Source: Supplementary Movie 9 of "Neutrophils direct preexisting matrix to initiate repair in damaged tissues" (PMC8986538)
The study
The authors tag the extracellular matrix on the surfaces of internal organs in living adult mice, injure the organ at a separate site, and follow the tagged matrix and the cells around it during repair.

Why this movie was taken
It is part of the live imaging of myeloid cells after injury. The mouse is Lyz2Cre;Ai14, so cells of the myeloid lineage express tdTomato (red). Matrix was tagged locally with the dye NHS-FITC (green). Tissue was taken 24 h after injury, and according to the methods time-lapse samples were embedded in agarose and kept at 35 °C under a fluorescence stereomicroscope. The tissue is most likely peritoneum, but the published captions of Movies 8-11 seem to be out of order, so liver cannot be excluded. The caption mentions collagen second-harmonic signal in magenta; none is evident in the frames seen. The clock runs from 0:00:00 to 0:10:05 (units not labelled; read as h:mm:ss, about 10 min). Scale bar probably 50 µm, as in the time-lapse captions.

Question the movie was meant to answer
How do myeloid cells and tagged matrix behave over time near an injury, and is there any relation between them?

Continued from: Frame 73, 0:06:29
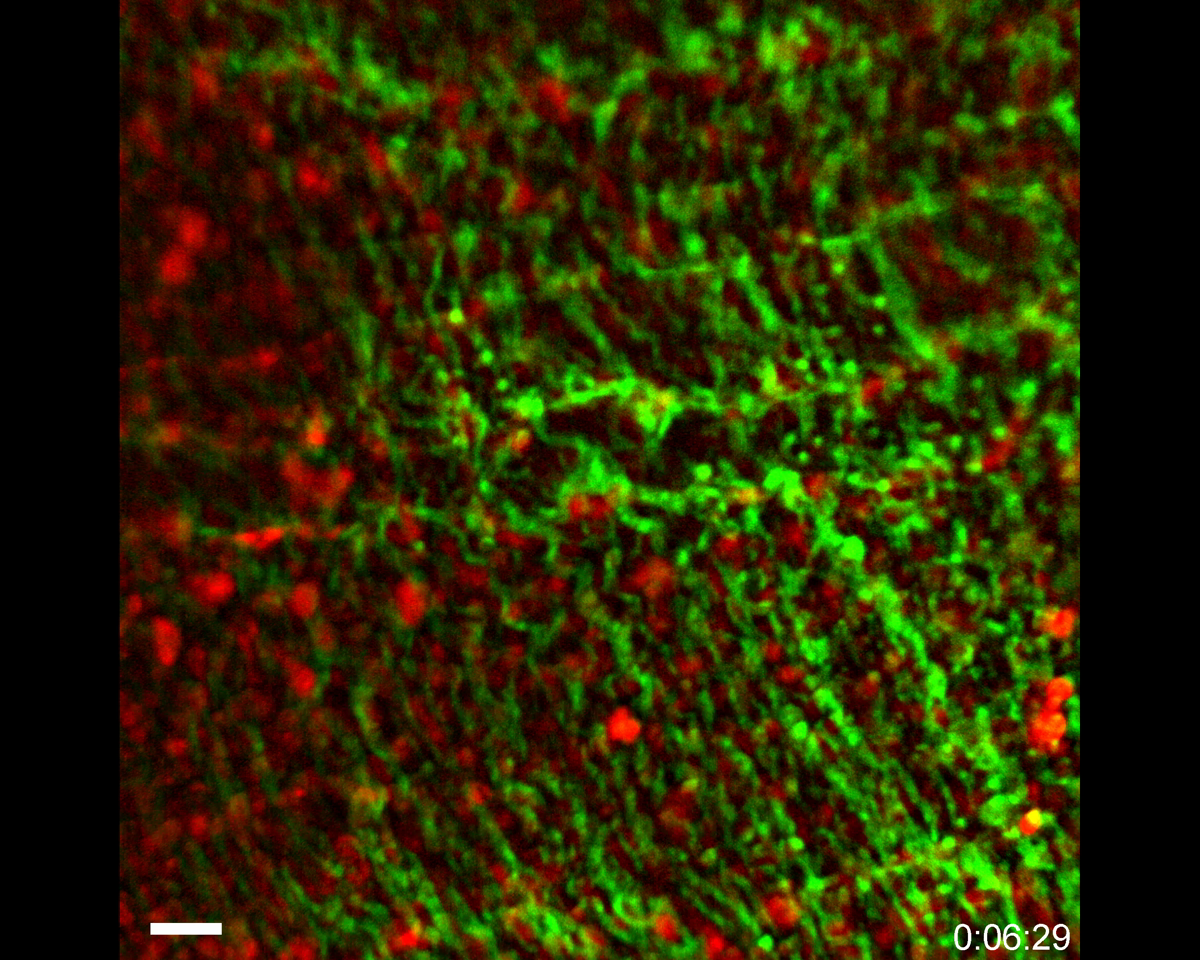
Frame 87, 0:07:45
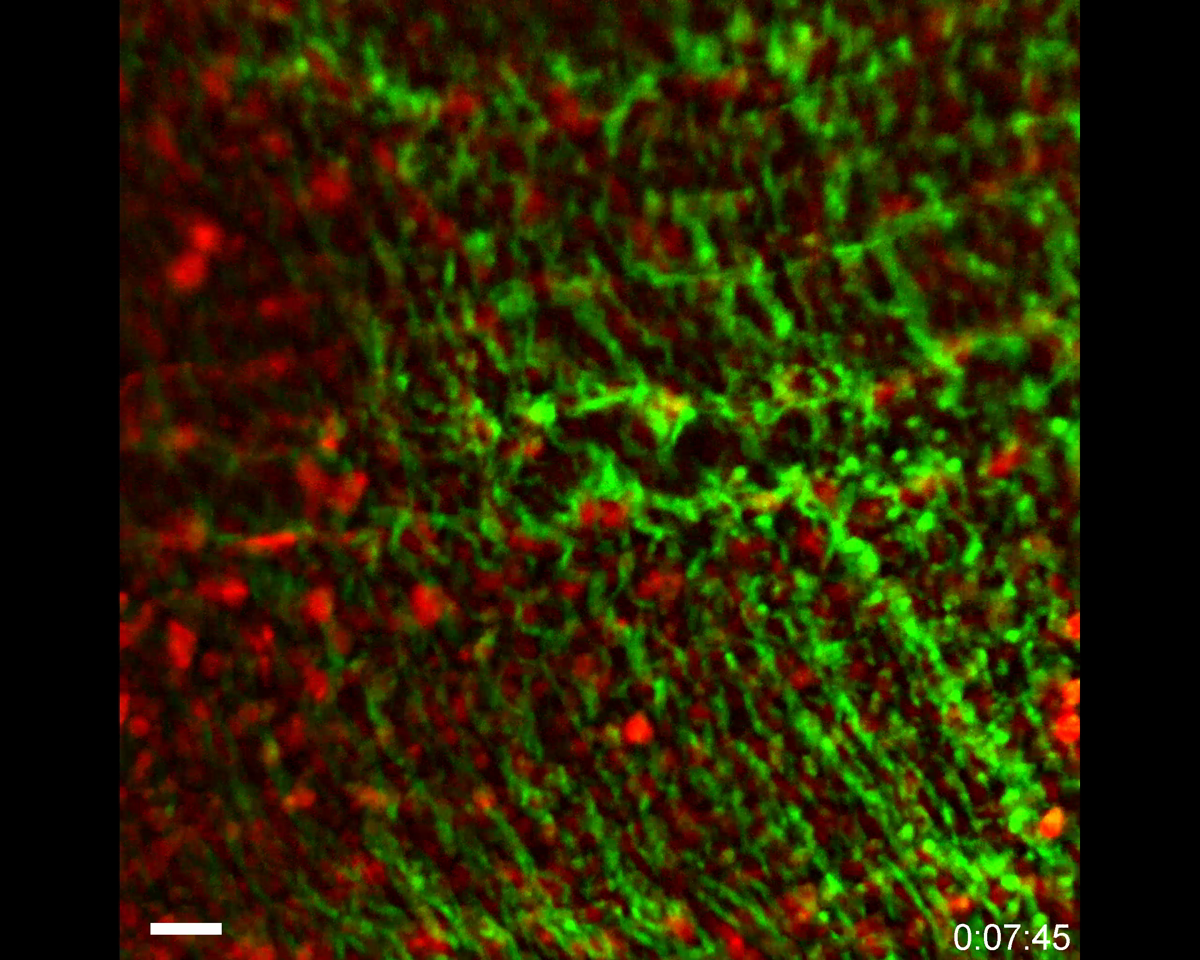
The strongest candidate for stable matrix carriage now weakens. The marginal myeloid cell keeps its sharp FITC cap for about half a minute more. FITC then covers most of the cell for some 30 s, and by the end only a diffuse double signal remains. The cell may still hold tagged material that has shifted or rotated, but a fragment sliding over it or a change in focus fits as well. Spread of a digested load through the cell would normally take longer. The cluster above stays mostly tdTomato-positive.

The FITC mass beside these cells gathers into a continuous patch and then looks granular again, so its earlier broken look was reversible and does not indicate degradation. The small body I called adherent beside a distant fibre keeps its place for most of the interval and is no longer distinct by the end, so its attachment lasted minutes but was probably temporary unless it left focus. Loose bodies still turn over among the strands.

The strands, the anchored clump and the large myeloid cells shift together by about 9–12 µm. Passive displacement still explains this, with no clear crawling or pulling.

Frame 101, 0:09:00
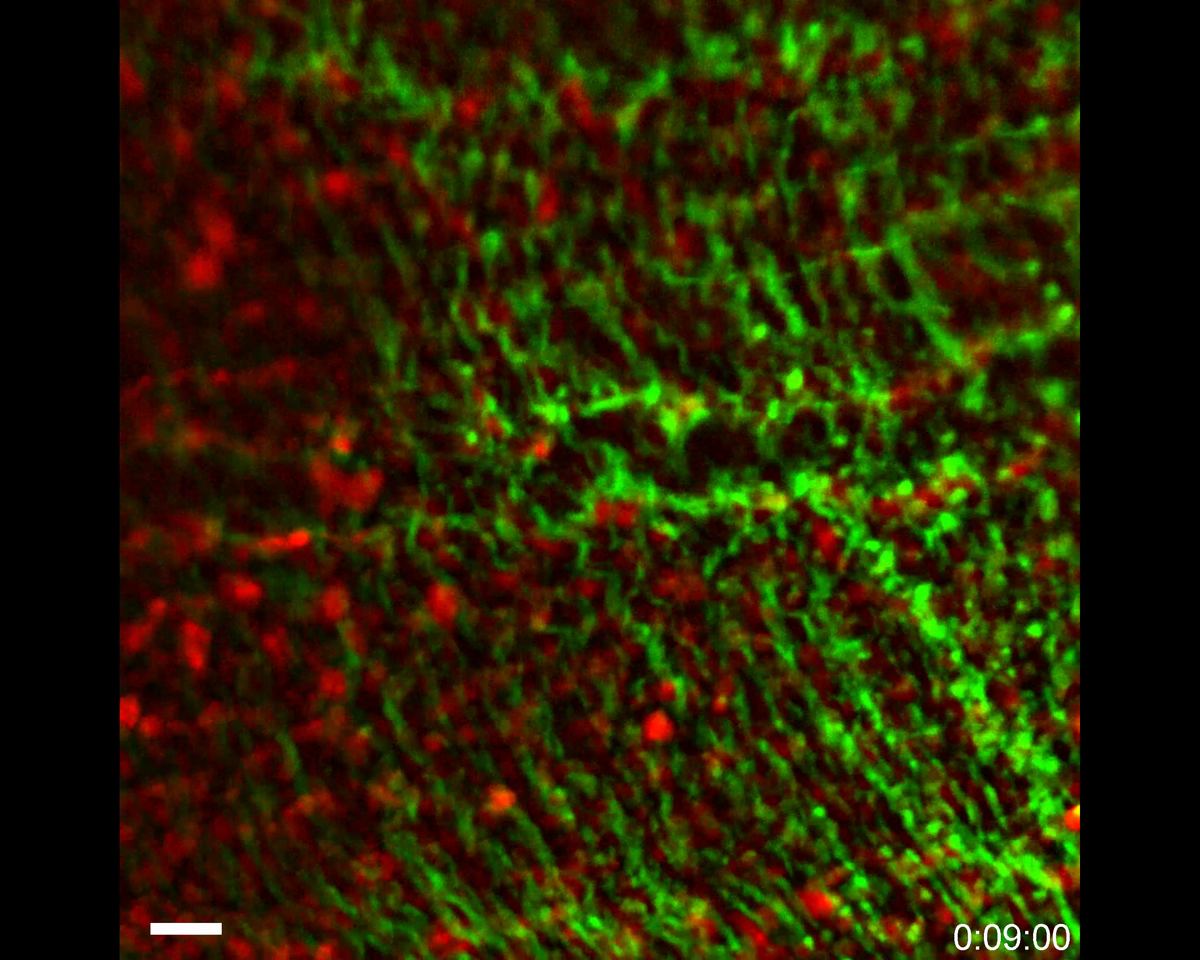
The double signal on the marginal myeloid cell is reversible, so the diffuse FITC I noted last time was not the end of its association. Its FITC concentrates again into a bright cap on the same outer side for roughly 25 s. The edge of view then cuts off that side first, so the cell's later, mainly tdTomato-positive look says little about FITC loss. A fragment held at the surface or in a compartment that turns in and out of focus could do this, and so could matrix stacked above or below. The cluster above has mostly left view.

Among the lower strands, another double-positive myeloid cell becomes brighter and more distinct. The FITC clump on the oblique ridge stays coherent for most of the interval, then looks looser and patchier at the end. At the same time some myeloid cells blur while others sharpen, so a shift in focal depth is more likely than degradation.

Large myeloid cells and strands again move together, by roughly 8–15 µm. Neighbouring cells keep their spacing, which still points to passive tissue displacement, with no clear crawling or pulling.

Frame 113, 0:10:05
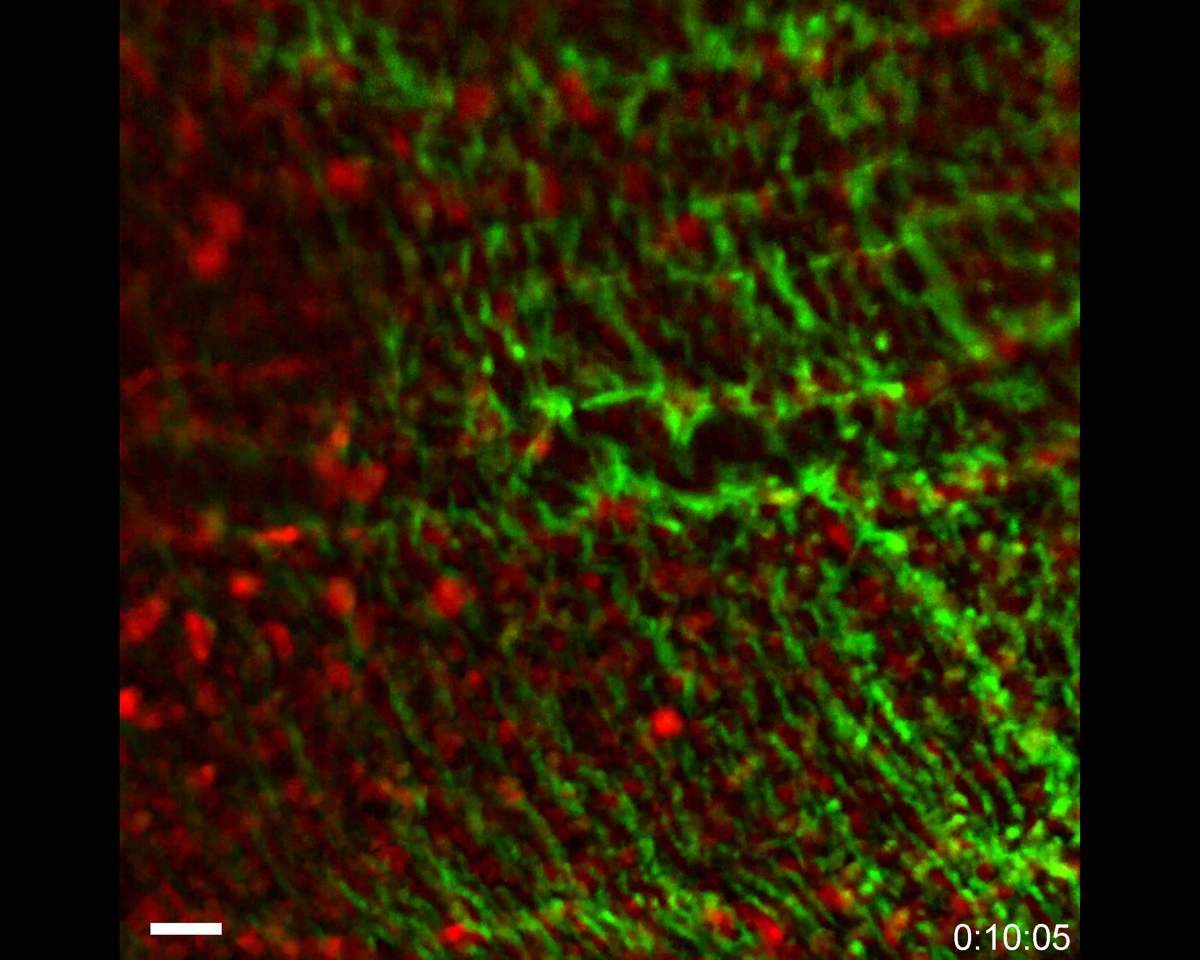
The large myeloid cells and anchored matrix end the recording displaced together, with no crawling or pulling resolved. Over much of the field the drift slows: the isolated bright myeloid cell and its larger neighbours shift by roughly 5–8 µm, and the strands above the gap by about 4 µm, while the FITC-rich side still moves about 10 µm. The tissue is therefore deforming slightly as well as sliding.

The marginal candidate for matrix carriage leaves view about 30 s in, leaving uptake unresolved. Another double-positive myeloid cell, among the lower strands, loses tdTomato and FITC together over the minute. Because digestion would not normally remove the cell's own reporter, it probably left the focal plane.

One FITC body stays on the strand bordering the dark gap for about 40 s before it is no longer distinct, again suggesting temporary trapping. Overall, tagged material includes an anchored network and a mobile fraction, while myeloid contact is mostly transient or ambiguous. Ten minutes may be too short to reveal slower matrix transport.

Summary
This organ surface, a day after injury, holds a fibrous matrix tagged before the recording and many myeloid cells, mostly rounded. At 0:00:00 FITC shows ordered strands, with fragments and grains toward one margin. From 0:01:10 the tagged material behaves as two fractions. The strands keep their branching, while rounded bodies about 8–11 µm across rearrange between them over tens of seconds, and a few lodge on strands for 10 s to about two minutes. Most move only a few micrometres between images, so crawling, slow drift and movement in depth all remain possible.

Strands and large myeloid cells travel together, by roughly 70–90 µm in ten minutes if the bar is 50 µm, and more slowly over much of the field in the last minute. Distances between them change by at most about 10%, so the tissue is probably displaced with slight deformation. The dimmer, smaller myeloid cells lose their arrangement within about half a minute while nearby strands stay put. Near the margin, double-positive cells lose and regain FITC (0:03:31, 0:04:36, 0:07:45, 0:09:00), too reversibly for digestion. The best candidate leaves view shortly after 0:09:00. FITC falls steadily by about half by 0:10:05, on strands as elsewhere, and a companion recording with much shorter intervals loses a similar share per image. That fits bleaching rather than matrix loss.

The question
The movie answers this partly. It shows that large myeloid cells and anchored strands move together (0:00:00, 0:02:26, 0:05:35, 0:07:45, 0:10:05), which tissue displacement explains without crawling or pulling. It also shows a mobile tagged fraction, clearest between 0:01:10 and 0:05:35.

Some myeloid cells are associated with tagged matrix for minutes: a cell in the marginal cluster keeps a FITC spot from about 0:03:10 to 0:05:00, and another near the margin carries FITC on one side from about 0:05:00 to 0:07:00 and again before 0:09:00. Surface binding, engulfment and stacking in depth cannot be separated, and no uptake step is visible. Whether myeloid cells transport matrix therefore stays unresolved. A single explant, without an uninjured comparison, cannot link these behaviours to injury.

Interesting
First, many mobile FITC bodies are leukocyte-sized but show little tdTomato. They could be FITC-labelled or matrix-coated cells outside the myeloid lineage, recruited macrophages in which Lyz2Cre did not act (known for another floxed gene, PMC4161449), or loose fragments. I am fairly sure they move, unsure what they are. Nuclear and membrane dyes, CD45 and mesothelial staining, and washing the surface would separate these.

Second, elongated myeloid cells lie end to end in thin lines on the FITC-poor side (0:00:00, 0:05:35, 0:10:05), crossing the main strand direction. Others line the ridge below the dark gap. They may follow vessels or tissue folds. The alignment is clear, the cause a guess; CD31 staining, intravascular dye and optical sections would test it.

Third, the dim myeloid cells rearrange while the large bright ones hold their places. The dim ones could be motile neutrophils or monocytes and the bright ones settled macrophages, but dimness may only mean depth, and vertical movement would look similar. I am fairly sure of the difference in behaviour, unsure of the identities. Ly6G and F4/80 labelling with fast three-dimensional imaging would test it.

